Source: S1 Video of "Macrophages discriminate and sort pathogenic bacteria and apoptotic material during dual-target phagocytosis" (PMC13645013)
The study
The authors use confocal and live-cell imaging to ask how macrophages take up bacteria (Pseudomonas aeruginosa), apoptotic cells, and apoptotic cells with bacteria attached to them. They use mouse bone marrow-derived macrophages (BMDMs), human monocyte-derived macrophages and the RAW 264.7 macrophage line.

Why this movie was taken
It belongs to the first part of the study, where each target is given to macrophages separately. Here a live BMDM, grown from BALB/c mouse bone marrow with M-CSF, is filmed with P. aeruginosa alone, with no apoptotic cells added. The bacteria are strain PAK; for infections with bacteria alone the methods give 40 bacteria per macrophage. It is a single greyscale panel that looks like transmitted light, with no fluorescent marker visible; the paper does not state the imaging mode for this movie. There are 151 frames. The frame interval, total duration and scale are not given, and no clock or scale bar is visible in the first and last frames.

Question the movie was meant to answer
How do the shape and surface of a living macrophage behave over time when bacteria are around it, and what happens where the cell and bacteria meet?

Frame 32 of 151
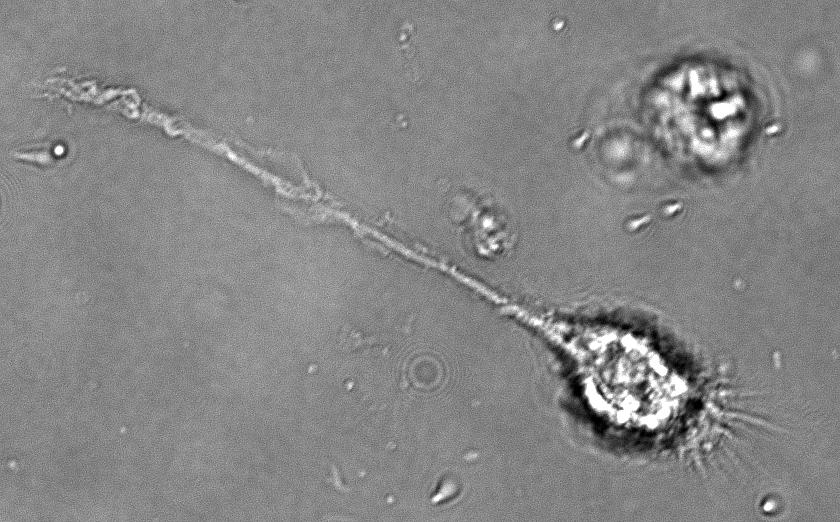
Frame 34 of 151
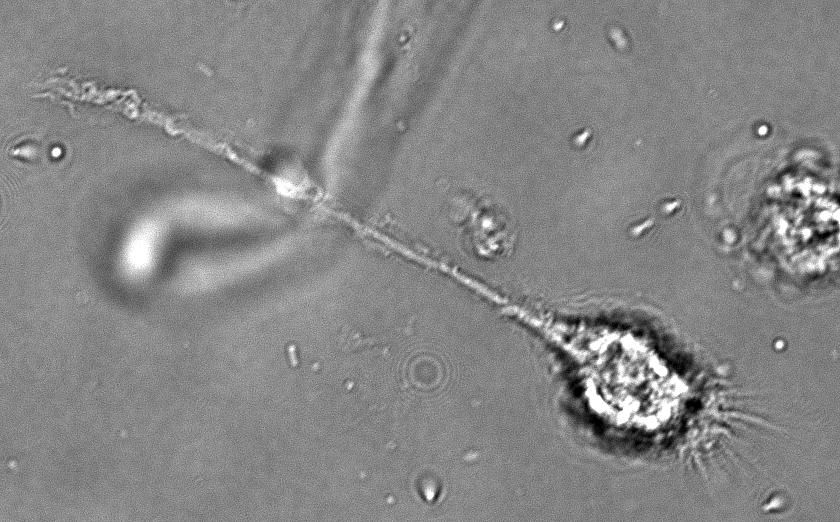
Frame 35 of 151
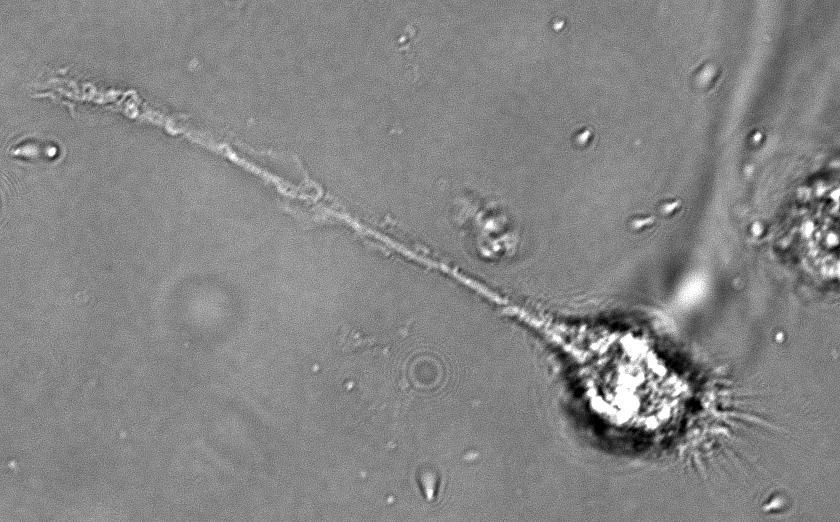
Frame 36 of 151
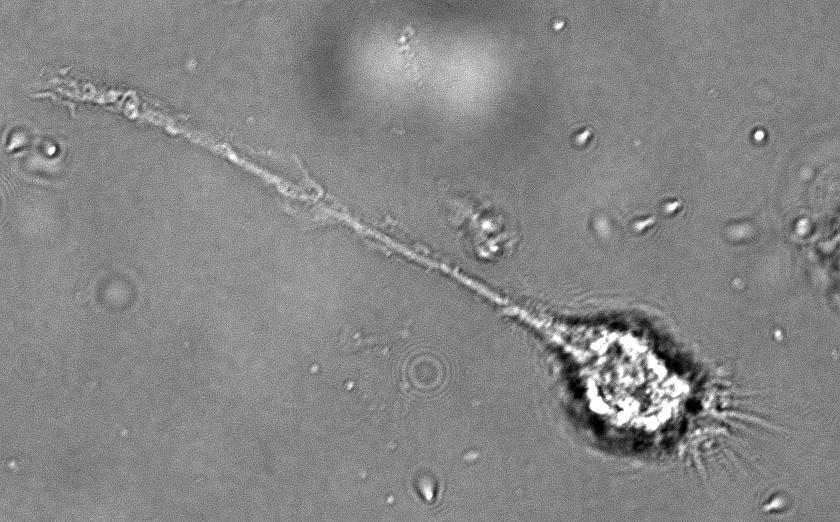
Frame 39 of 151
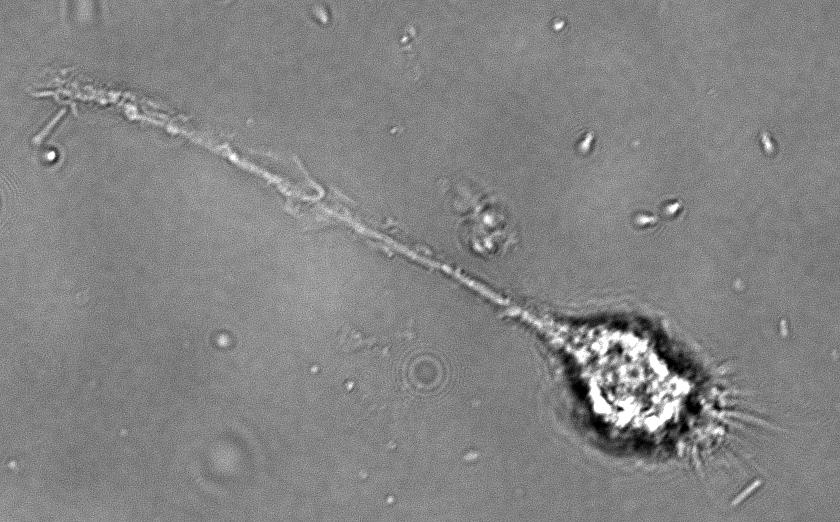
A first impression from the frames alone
Membrane swellings and fold ends seem to drift along the process toward the body. The notes read the shaft as local remodelling. Across the sheets, the inner end of the mid-shaft loop lies progressively nearer the body from about 26 to 73. Later, a swelling on the inner shaft that is near the clump at about 91-108 lies clearly closer to the neck by 124 and closer still by 151. A node farther out shifts the same way less. The tip draws back too. Inference: the process may return membrane to the body as moving packets, through retrograde cortical flow, contraction or organelle transport. This links tip retraction to body rounding, which the summary calls uncoupled.

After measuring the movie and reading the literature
Macrophage's long arm flows toward its cell body
In one filmed macrophage, folds and beads along its long arm slide toward the cell body, fast near the body and near the tip and slowest in between, so marks on the inner arm spread apart while the body rounds up.

What cannot be tested here comes first. This is one arm of one macrophage, in plain transmitted light, with no inhibitor, marker, clock or bacteria-free control. Cause and mechanism are untested.

The first reader thought folds on the long arm drift toward the body. They do. I straightened the arm in all 151 frames and made a kymograph, which is filled with slanted tracks running bodyward. Of 420 matched windows, 397 moved bodyward, 6 tipward and 17 not at all. Of 227 overlapping feature tracks, 190 moved bodyward, none tipward and 37 stayed still. Dish specks did not move, reversing time reversed the sign, and a strip beside the arm gave zero.

The arm does not move as one piece. Speed is about 0.4 px per frame near the tip, near zero at about a quarter of the way in, and 0.7-0.8 near the body. Three pairs of marks on the inner and middle arm spread apart by a third to a half; a pair at the neck closed by a quarter; one outer pair closed to 0.6. So the inner arm as a whole is extending, but not its last stretch, and the outer arm rests on sparse data.

I read this as the arm being drawn in bulk toward the body, at about 60%. The centre line moves as well as the edges. Against this, the edges disagree with each other about two thirds of the way in, shaft width shows no clear thinning, and texture near the tip flows early while the tip edge barely moves. Surface flow over a slower core therefore stays a real rival, at about 30%.

The body rounds as this happens: its aspect ratio falls from 1.88 to about 1.2 without net movement of its centre, and inner-arm speed rises from about 0.5 to 0.9-1.0. The inner arm already moves while the tip has withdrawn about 8 px by frame 61. This is an association in one cell; a pull by the contracting body is my inference.

The paper's text cites the movie only for continuous ruffling. Fig 2 was not among the files offered; its legend describes fixed cells. The two other movies opened lack a comparable arm. The nearest known result is bulk retraction in neurites after nocodazole, with a graded speed. What remains new is the cell type and the two-ended profile, once.

Next: several cells, membrane, actin and microtubule markers, with and without bacteria, and myosin II block. If microtubules stay fixed while folds slide, surface flow wins; if all spread together, bulk drawing-in wins.

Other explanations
1. Cortical or membrane retrograde flow sliding over a slower or still core, about 30%. For: folds are surface structures; flanks disagree near s 380-420; tip texture flows while the tip edge is almost still. Against: the centre line also moves (0.6-0.8 px/frame at s 460-540) and no stationary set of tracks is evident in the kymograph at s above 440; transmitted light mixes surface and core.
2. Dynein-driven retrograde sliding of the whole microtubule array, about 7% as main driver. For: BMDM protrusions in the paper contain aligned microtubules. Against: in neurons distal patches were only 12.5% faster than proximal ones and spacing was kept; here spacing changes by a third or more.
3. Separate packets or vesicles carried by motors, under 5%. Against: neighbouring features mostly move together, 0 of 227 tracks tipward.
4. Drift, body translation or registration error, under 2%. Against: specks and body centroid fixed, controls null.
5. Folds forming and vanishing in place: excluded as the whole story by tracks of 100-150 frames in the inner half; it may account for part of the outer half.
6. Whole process pulled like a rigid rope: excluded by the speed gradient.

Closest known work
PMC5544698 (passages opened) is nearest. In chick neurites nocodazole raises tension and causes bulk retraction of docked mitochondria with a speed that varies along the neurite. Same: coherent bulk retraction, position-dependent speed. Differs: neuron, drug-induced, moving in the distal 75 µm and still beyond 100 µm from the growth cone; here the region next to the body is fastest. What is left as new: the cell type and this two-ended speed profile, in one cell.
PMC9635824 (passages opened): dynein-dependent retrograde flow of the microtubule array to the soma in neurites, 0.53 µm/min. Same direction; differs in cell, marker and nearly constant spacing.
PMC6275320 (passages opened): review treating neurites as active fluids; retraction is expected when contractility is higher in the axon than in the growth cone.
PMC4848558 (passages opened): cites RhoA/RhoB-null macrophages with failed tail and extension retraction; no flow map in those passages. Its primary paper PMC4215254 could not be opened.
PMC7265309 (passages opened): dendritic-cell protrusions retract by RhoA-actomyosin after local microtubule loss; no shaft flow profile in those passages.
PMC2518865 (abstract opening only, not opened): virus particles move rearward along actin-rich protrusions of HeLa cells.

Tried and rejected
Drift and registration error: rejected with specks, an off-process strip, time reversal and shuffling. Packet transport: 0 of 227 tracks go tipward. Sliding over a still core: tested by splitting the shaft into centre and flanks; the gradient is present overall in all three, but the flanks disagree near s 380-420, so sliding is not excluded. Shaft thinning as a test of stretch: did not give clear support. Pair spacing: one of four inner or middle pairs, at the neck, went the other way. Fibres on the opposite side of the body were viewed at four times and not tracked. S8 kymographs: no comparable flow, different geometry. Physical speeds not given: flat rods measure about 30-40 px, roughly 0.07 µm per px if they are 2-3 µm long, but the frame interval is unknown.

